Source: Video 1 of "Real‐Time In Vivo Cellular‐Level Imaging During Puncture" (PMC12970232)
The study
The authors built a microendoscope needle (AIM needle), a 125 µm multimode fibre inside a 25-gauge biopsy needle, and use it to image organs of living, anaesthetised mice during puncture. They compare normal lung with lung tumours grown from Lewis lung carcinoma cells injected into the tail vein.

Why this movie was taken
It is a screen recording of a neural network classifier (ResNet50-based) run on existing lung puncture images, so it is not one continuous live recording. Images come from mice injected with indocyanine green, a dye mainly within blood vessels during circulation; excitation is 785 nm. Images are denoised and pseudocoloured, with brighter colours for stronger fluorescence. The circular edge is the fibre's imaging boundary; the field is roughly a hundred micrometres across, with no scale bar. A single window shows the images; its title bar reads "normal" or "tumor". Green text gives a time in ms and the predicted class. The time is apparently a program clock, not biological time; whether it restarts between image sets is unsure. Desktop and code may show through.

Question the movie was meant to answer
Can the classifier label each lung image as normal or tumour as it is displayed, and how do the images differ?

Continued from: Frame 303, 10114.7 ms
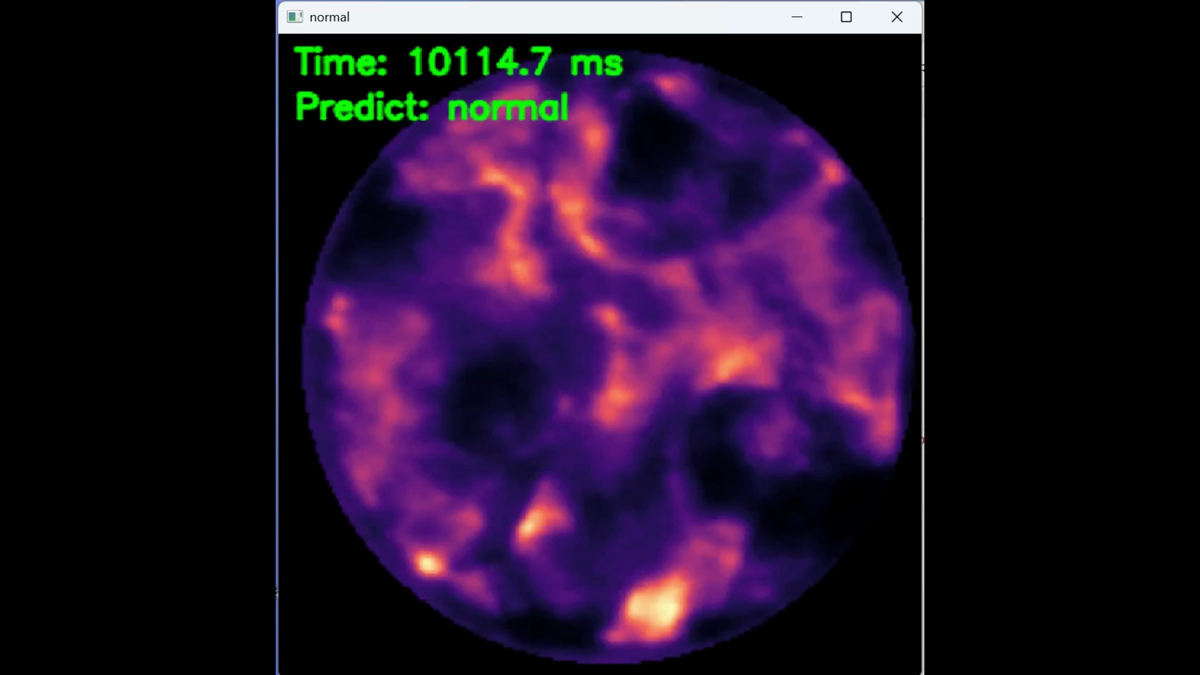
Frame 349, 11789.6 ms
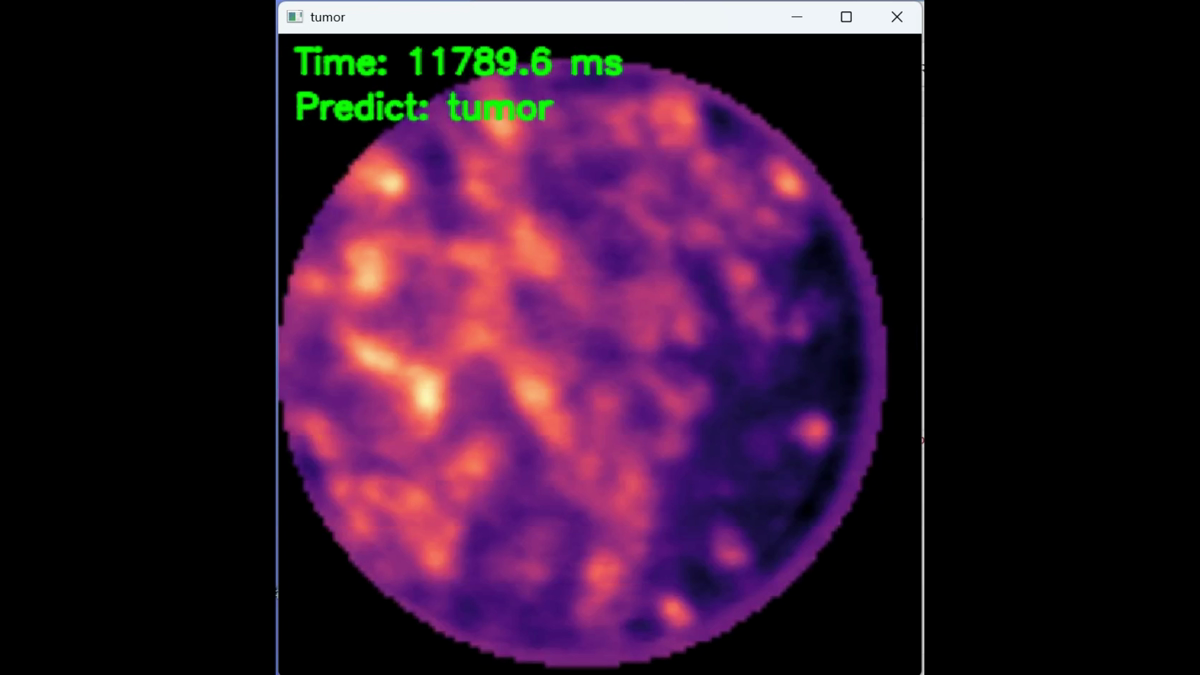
The tumour appears to keep its vessel layout while the dye within it varies. The normal field stays still, then gives way to what is probably the spotted tumour site, which is held and then replaced by a second version of itself. The brightest spots and thick marginal band keep their places, whereas haze near the upper border and links between spots weaken. Fixed positions favour anchored vessels over drifting cells; the fading could reflect changing blood content, a slight focus shift or rescaled brightness.

Calling these spots separate now looks too strong: many are joined by dye-filled strands around dim gaps of about 5-10 µm, if the field is about 100 µm. The gaps could hold unlabelled tumour cells, but the mesh also resembles face-on septal capillaries. Lung metastases can co-opt existing alveolar vessels, which is possible here.

The patchy site then returns, its forked bands beside the dim side. Sampled predictions match their labels.

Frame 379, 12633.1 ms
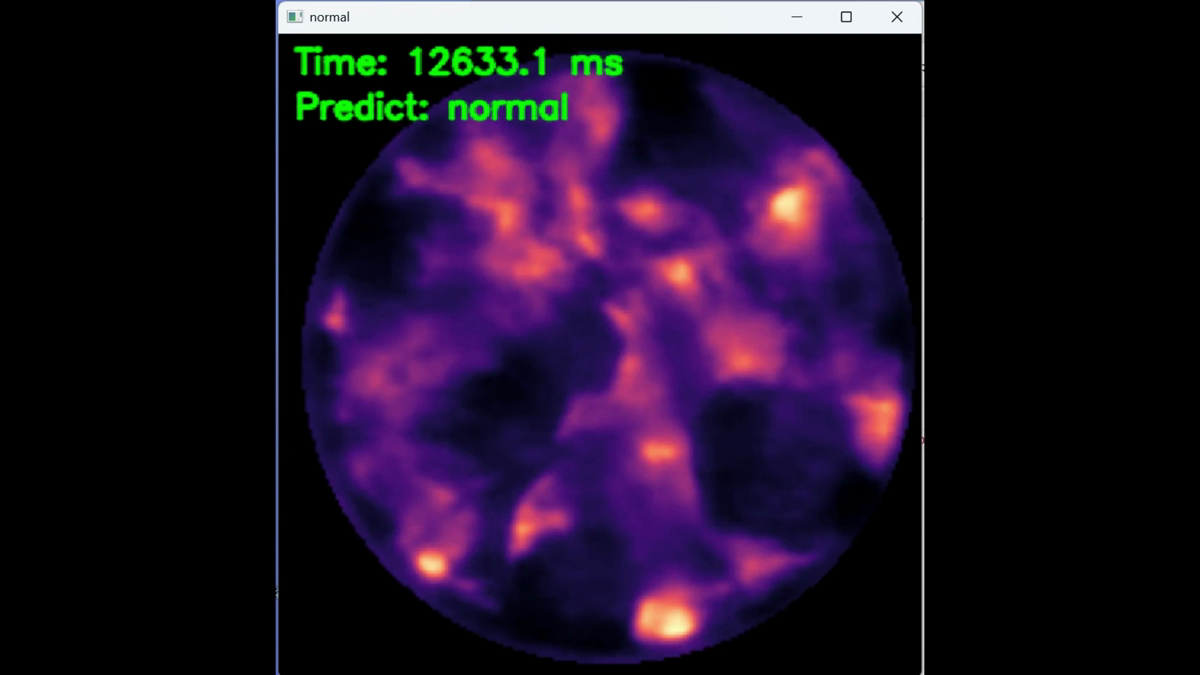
The normal lung probably carries much of its labelled blood here where alveolar walls meet. Wedge-shaped, dye-filled pieces taper into thin or faint walls around the dark airspaces, and the brightest patches, roughly 8-10 µm across if the field is about 100 µm, could be corner vessels or small vessels running toward the fibre. In other lungs, inflation flattens septal capillaries while those in alveolar corners stay open (PMC10070844), so unequal filling is plausible, though overlap in depth also brightens corners.

This is probably the winding-segment site in another state. The wedge and the thick marginal patch keep their places, but the winding segments and the mottled sheets beside them carry less signal, while a bright patch appears near one margin. A dim, broad septum with one bright spot now separates two airspaces about 25 µm across; its width suggests a tilted wall. Tissue moving through focus or uneven capillary filling could produce such opposite changes. Elsewhere a small loop surrounds a 3-4 µm gap, fitting face-on capillary mesh around unlabelled tissue.

The patchy tumour site stayed still before this normal field replaced it, and this field also holds still. Predictions match the labels. Bright, isolated patches alone therefore do not indicate tumour.

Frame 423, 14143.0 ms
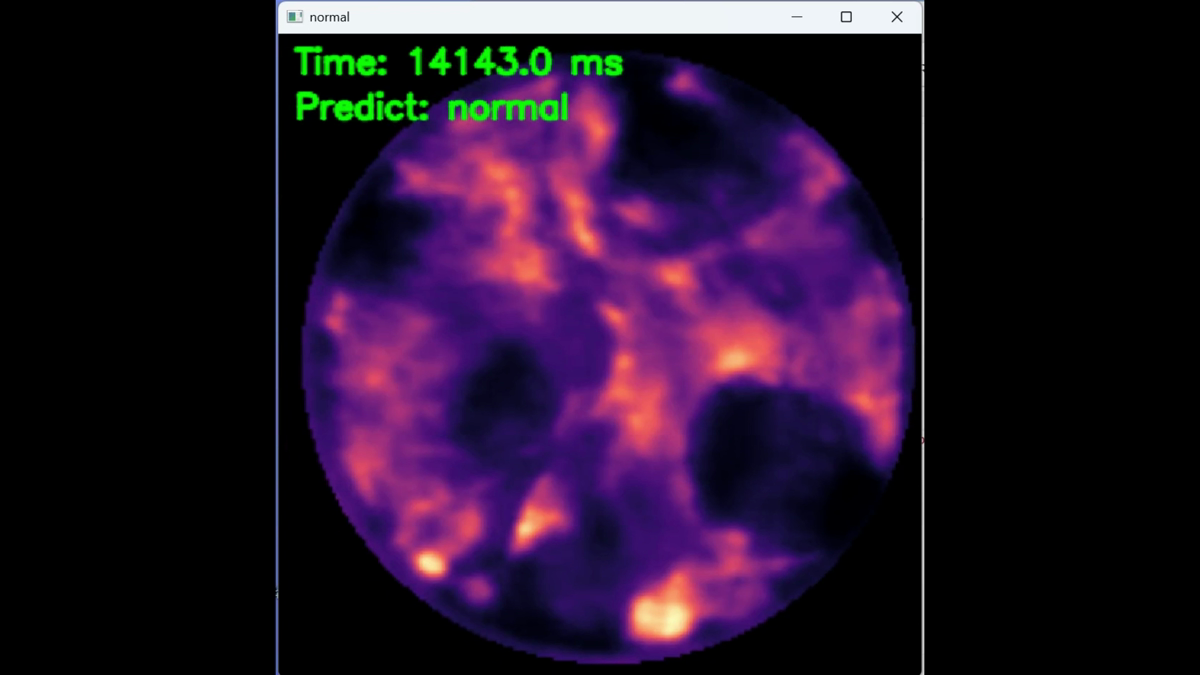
The normal lung shows two alveolar neighbourhoods changing while their frameworks persist. After the spotted tumour site, the thin-walled site returns in a state that links earlier views. Its oval airspace, forked wall and small ringed airspace sit 4-6 µm, if the field is about 100 µm, from their places in both the large-oval and the connected-airspace views, so those are probably one neighbourhood. Here the septum beside the rounder airspace reaches the wall below and closes it off.

The previous normal field then comes back altered. The wedge at a wall corner, the thick marginal patch and the paired upper segments keep their places, but the broad septum's junction and the mottled sheets beside the airspaces carry more signal, so it again resembles the winding-segment view. Meanwhile, a bright patch near the opposite margin and the spot on the septum largely vanish.

Brightness rescaling alone cannot produce such opposite changes. Capillary refilling, passing blood cells or breathing that moves septa through focus could. The central dark space is now a smaller oval, about 15-20 µm, perhaps because a tilted wall has entered focus or the alveolus has partly deflated.

My corner-vessel reading now suits the persistent patches better than those that vanished. Predictions match their labels.

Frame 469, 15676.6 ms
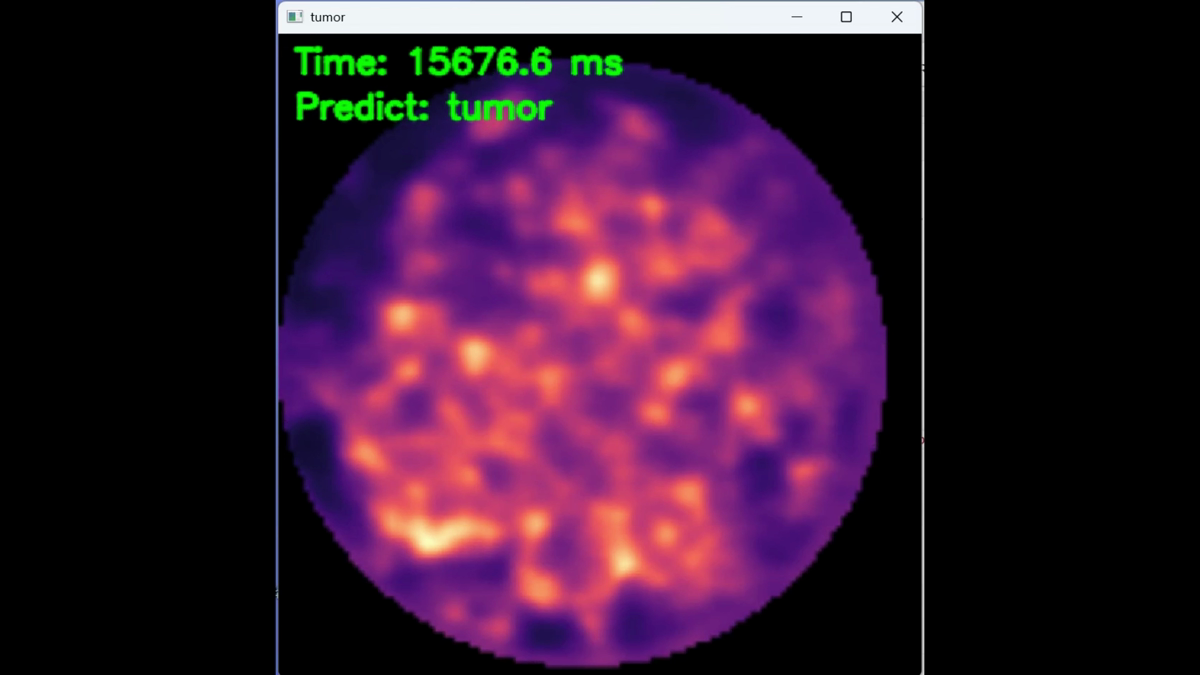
The tumour probably keeps the same anchored vessel network here while its hazy background changes. Before it, a normal field not described earlier appears and stays still. A curved, dye-filled septum about 4-5 µm wide and over 40 µm long, if the field is about 100 µm, runs between dark airspaces, and a small loop near its end encloses a gap of about 4 µm. Both suit septal capillaries, the loop as one mesh of a wall seen partly face-on. The spotted tumour site then appears as a hazier view, replaced by a crisper one in which the gaps between spots darken.

The bright spots, their connecting strands and the marginal band hold their places. That band, about 20 µm long and 6-7 µm wide, fits a small vessel lying along the image plane.

The haze is lost unevenly, grading along image rows rather than following tissue boundaries. That suggests signal drifting while each image was scanned line by line more than blood moving between vessels. My leakage reading of the haze is therefore weaker: dye in the interstitium would be slow to clear, though the true time between views is unknown. Predictions match the labels, but both tumour views come from probably one site.

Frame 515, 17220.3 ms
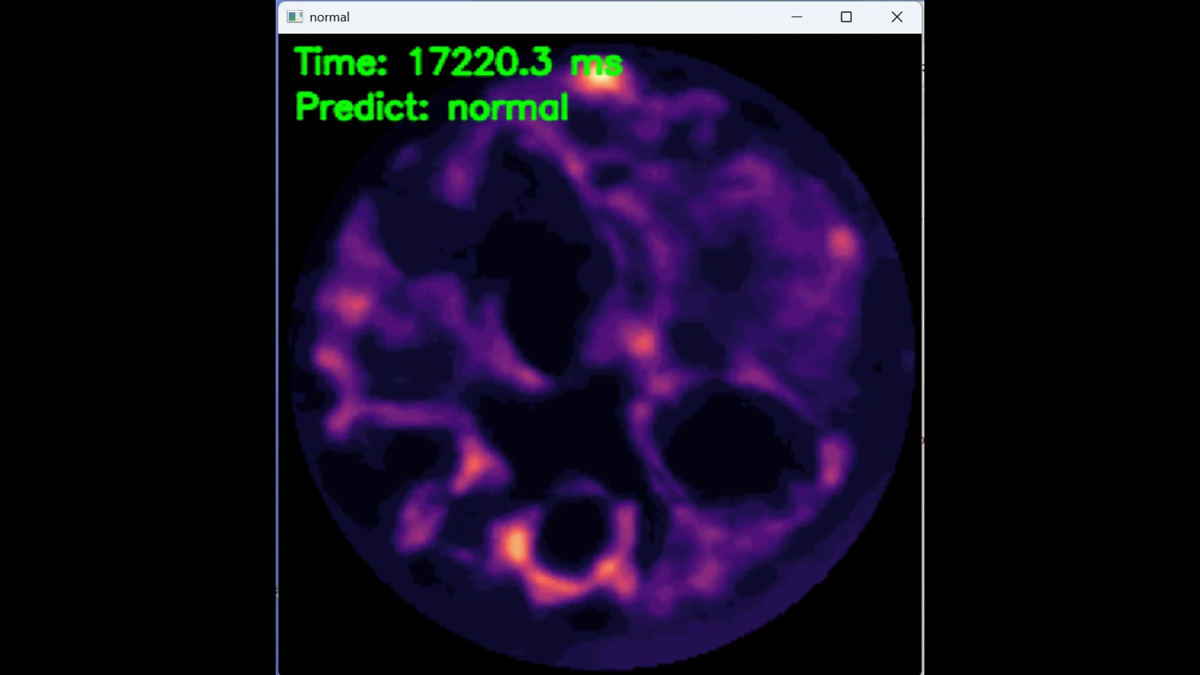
The tumour's vessel layout again stays anchored while diffuse signal varies around it. At what is probably the same spotted site, one half of the field first brightens while the other half darkens, then haze rises nearly everywhere, but the bright spots and marginal vessel keep their places. The first change divides along image rows, cutting across vessels and gaps alike. Tissue has no reason to follow that line, so the signal probably drifted while the image was scanned line by line; whole-field motion during the scan could add to it. The later haze also lifts the marginal voids, suggesting added out-of-focus light or rescaled contrast more than selective capillary filling. Steady leakage would not explain these swings, although the views may not be in true order.

The normal lung then returns, probably at the thin-walled site, and stays still. Its curved septum partly splits into two strands, perhaps neighbouring capillaries in one wall or walls beside a narrow pocket. A thick, incomplete ring encloses a dark space about 12 µm wide, if the field is about 100 µm. That exceeds the mesh gaps measured earlier, so it may be an airspace cut near its end rather than a capillary loop. Predictions match their labels.

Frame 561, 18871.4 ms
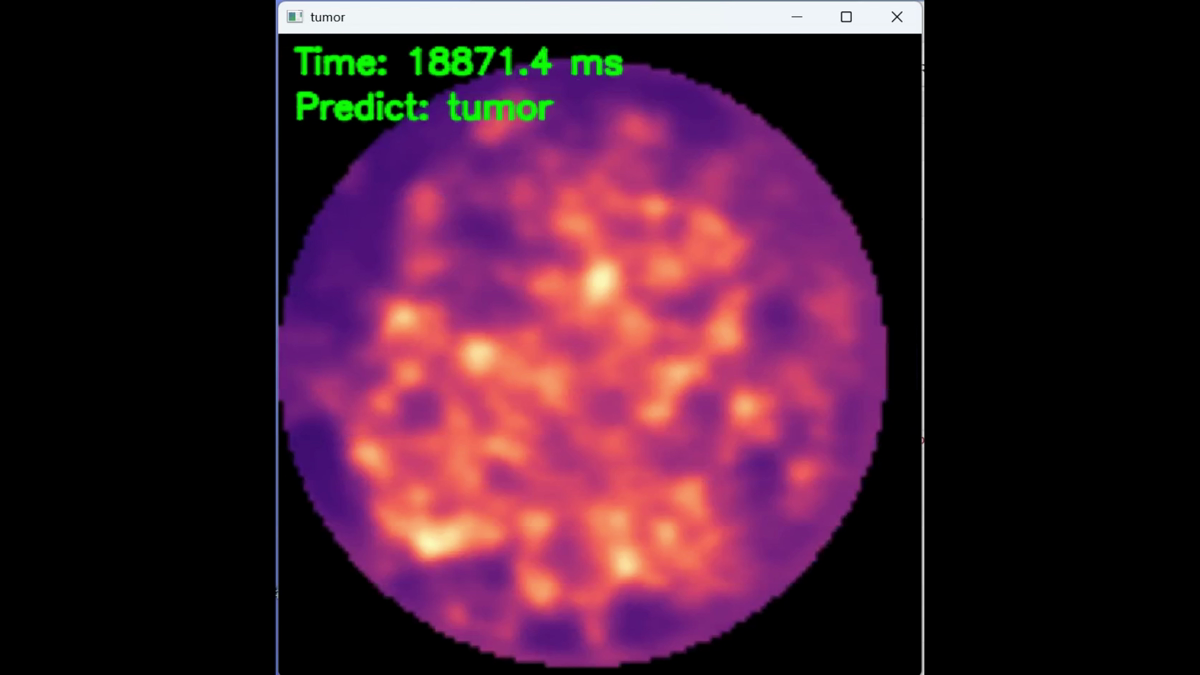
The normal lung probably shows alveolar walls shifting through focus around an anchored framework. After a field with forked and looped segments beside a dark oval airspace, probably the first normal site, the face-on mesh neighbourhood returns in two states, first altered and then close to its earlier view. The upper airspace's lower edge, the central septum and a small ringed pocket keep their places. Beside that septum, however, a mottled sheet spreads into a space about 40 µm across, leaving a dark oval about 15 µm wide, if the field is about 100 µm.

Air cannot take up dye, so a tilted, capillary-rich wall probably entered focus, or the alveolus partly deflated. The marginal tissue also shifts and the crossing wall beside it fades, while a capillary junction brightens. Such uneven changes favour breathing or needle pressure over brightness rescaling, though blood refilling could contribute; the true order is unknown. Since one of the two states recurs almost unchanged, the wall movement was probably reversible.

The hazy tumour field that follows closely matches the spotted site, adding little independent evidence. Predictions match their labels.

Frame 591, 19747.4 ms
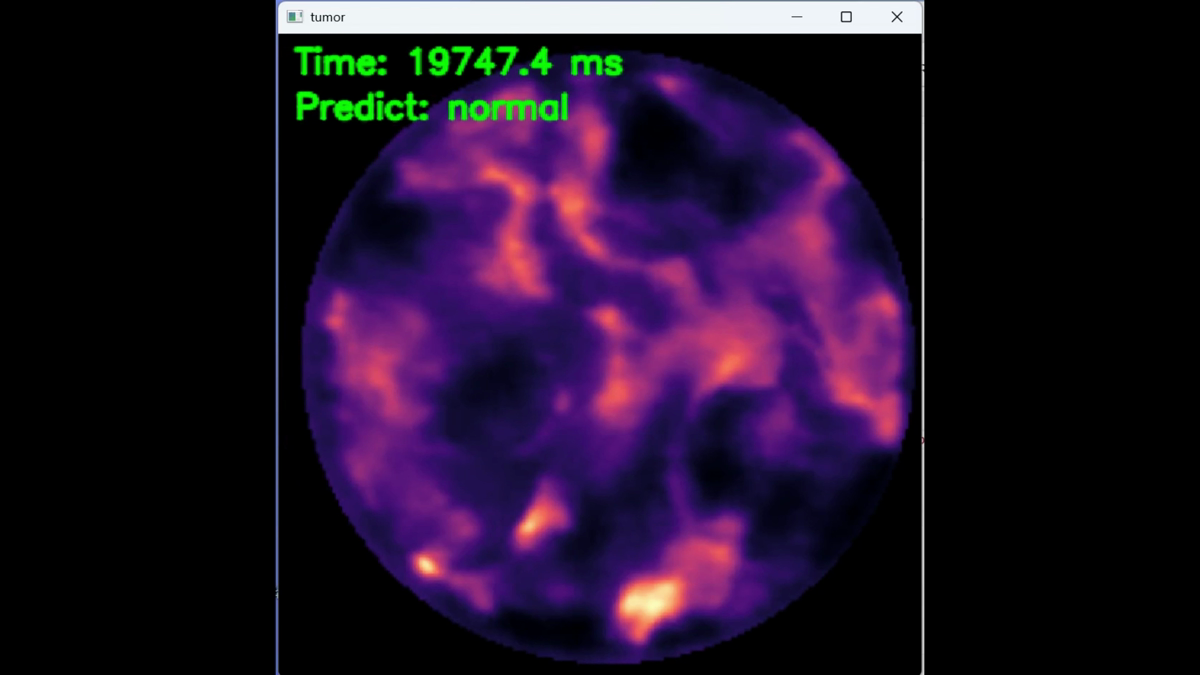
The normal lung appears to carry blood unevenly along one continuous wall system. After the hazy tumour site stays unchanged, a normal field returns with two winding upper segments, a wedge and a bright marginal patch. It probably matches the winding-segment field described earlier and perhaps the later wedge field too, so these may all be one site.

A faint septum, about 3 µm wide and 20 µm long if the field is about 100 µm, runs between dark airspaces and joins brighter tissue at both ends. The wall therefore continues where dye is sparse, probably because its capillaries are thin, partly collapsed or slightly out of focus. Within the large dim space, a small spot sits beside a faint curved line, more suggestive of a capillary in a deeper wall than a loose cell.

The lung holds still while shown. The final title reads tumor over this unchanged image predicted normal, probably display lag rather than an error.

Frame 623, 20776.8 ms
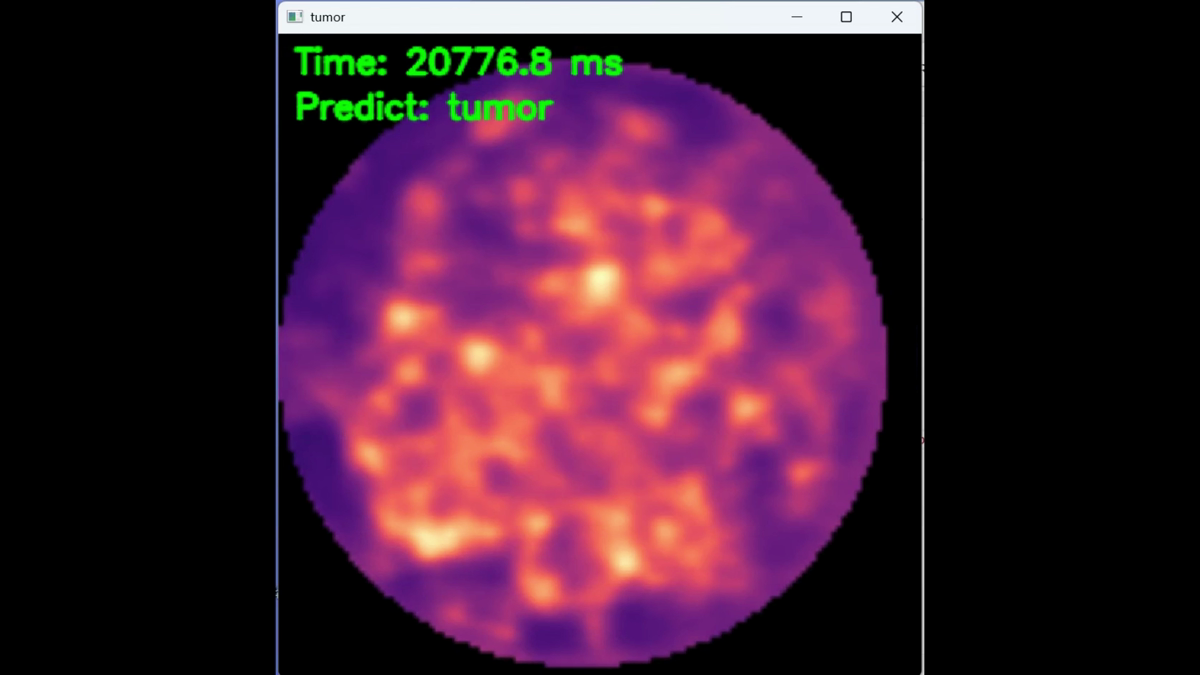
The tumour again appears to keep its vessel scaffold while diffuse signal thickens around it, and the rise is uneven. The normal lung gives way to what is probably the spotted tumour site, first in a crisper view, then in a hazier one that stays still. The bright spots and marginal vessel hold their places. Nearly the whole field brightens, but the interior gaps fill several times more toward one edge than toward the other, and a patch beside the brightest spot strengthens.

Much of that slope follows image rows, as at this site before, so drift or whole-field motion during a line-by-line scan probably explains it better than capillaries refilling on one side. The smaller local changes left over still allow tissue moving through focus or shifting blood; the true order is unknown. Near the marginal vessel, spots joined by dye-filled strands enclose an unlabelled gap about 6 by 10 µm, if the field is about 100 µm, which could hold tumour cells or septal tissue between capillaries.

Tumour predictions persist despite the haze. The earlier mismatched title is followed by this tumour image, supporting display lag.

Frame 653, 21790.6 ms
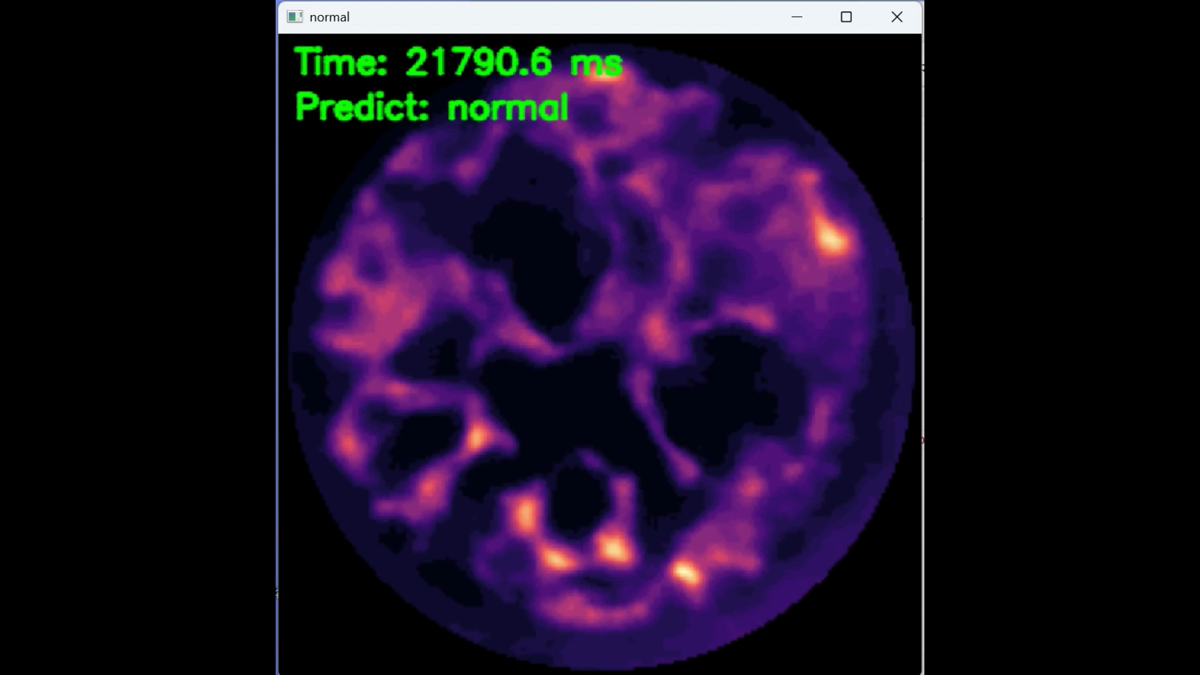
The normal lung now looks more like several alveoli opening into a shared airspace than a set of closed chambers. The thin-walled site, probably the one described earlier, returns and stays still. Its central septum, about 3 µm wide and 20 µm long if the field is about 100 µm, ends in a slightly thickened tip, so the spaces on either side join around it in this plane. In two earlier views of what is probably this site the septum reached the wall below and closed the rounder space. The free tip therefore probably depends on which plane through the wall is in focus, as at the edge of an alveolar mouth, or on inflation. Other wall tips also point into the central space, fitting alveolar mouths around a duct or sac. In other lungs, alveoli open into ducts through entrance rings formed by the free edges of septa (PMC10070844); the fibres there are unlabelled here, and walls leaving focus remain possible.

Before this, the tumour site keeps its spots and marginal vessel while the dye changes once, slightly: part of the field brightens by a few per cent of the display range and the rest barely shifts. So small a change does not separate focus, drift during the scan or shifting blood. Predictions match the labels.

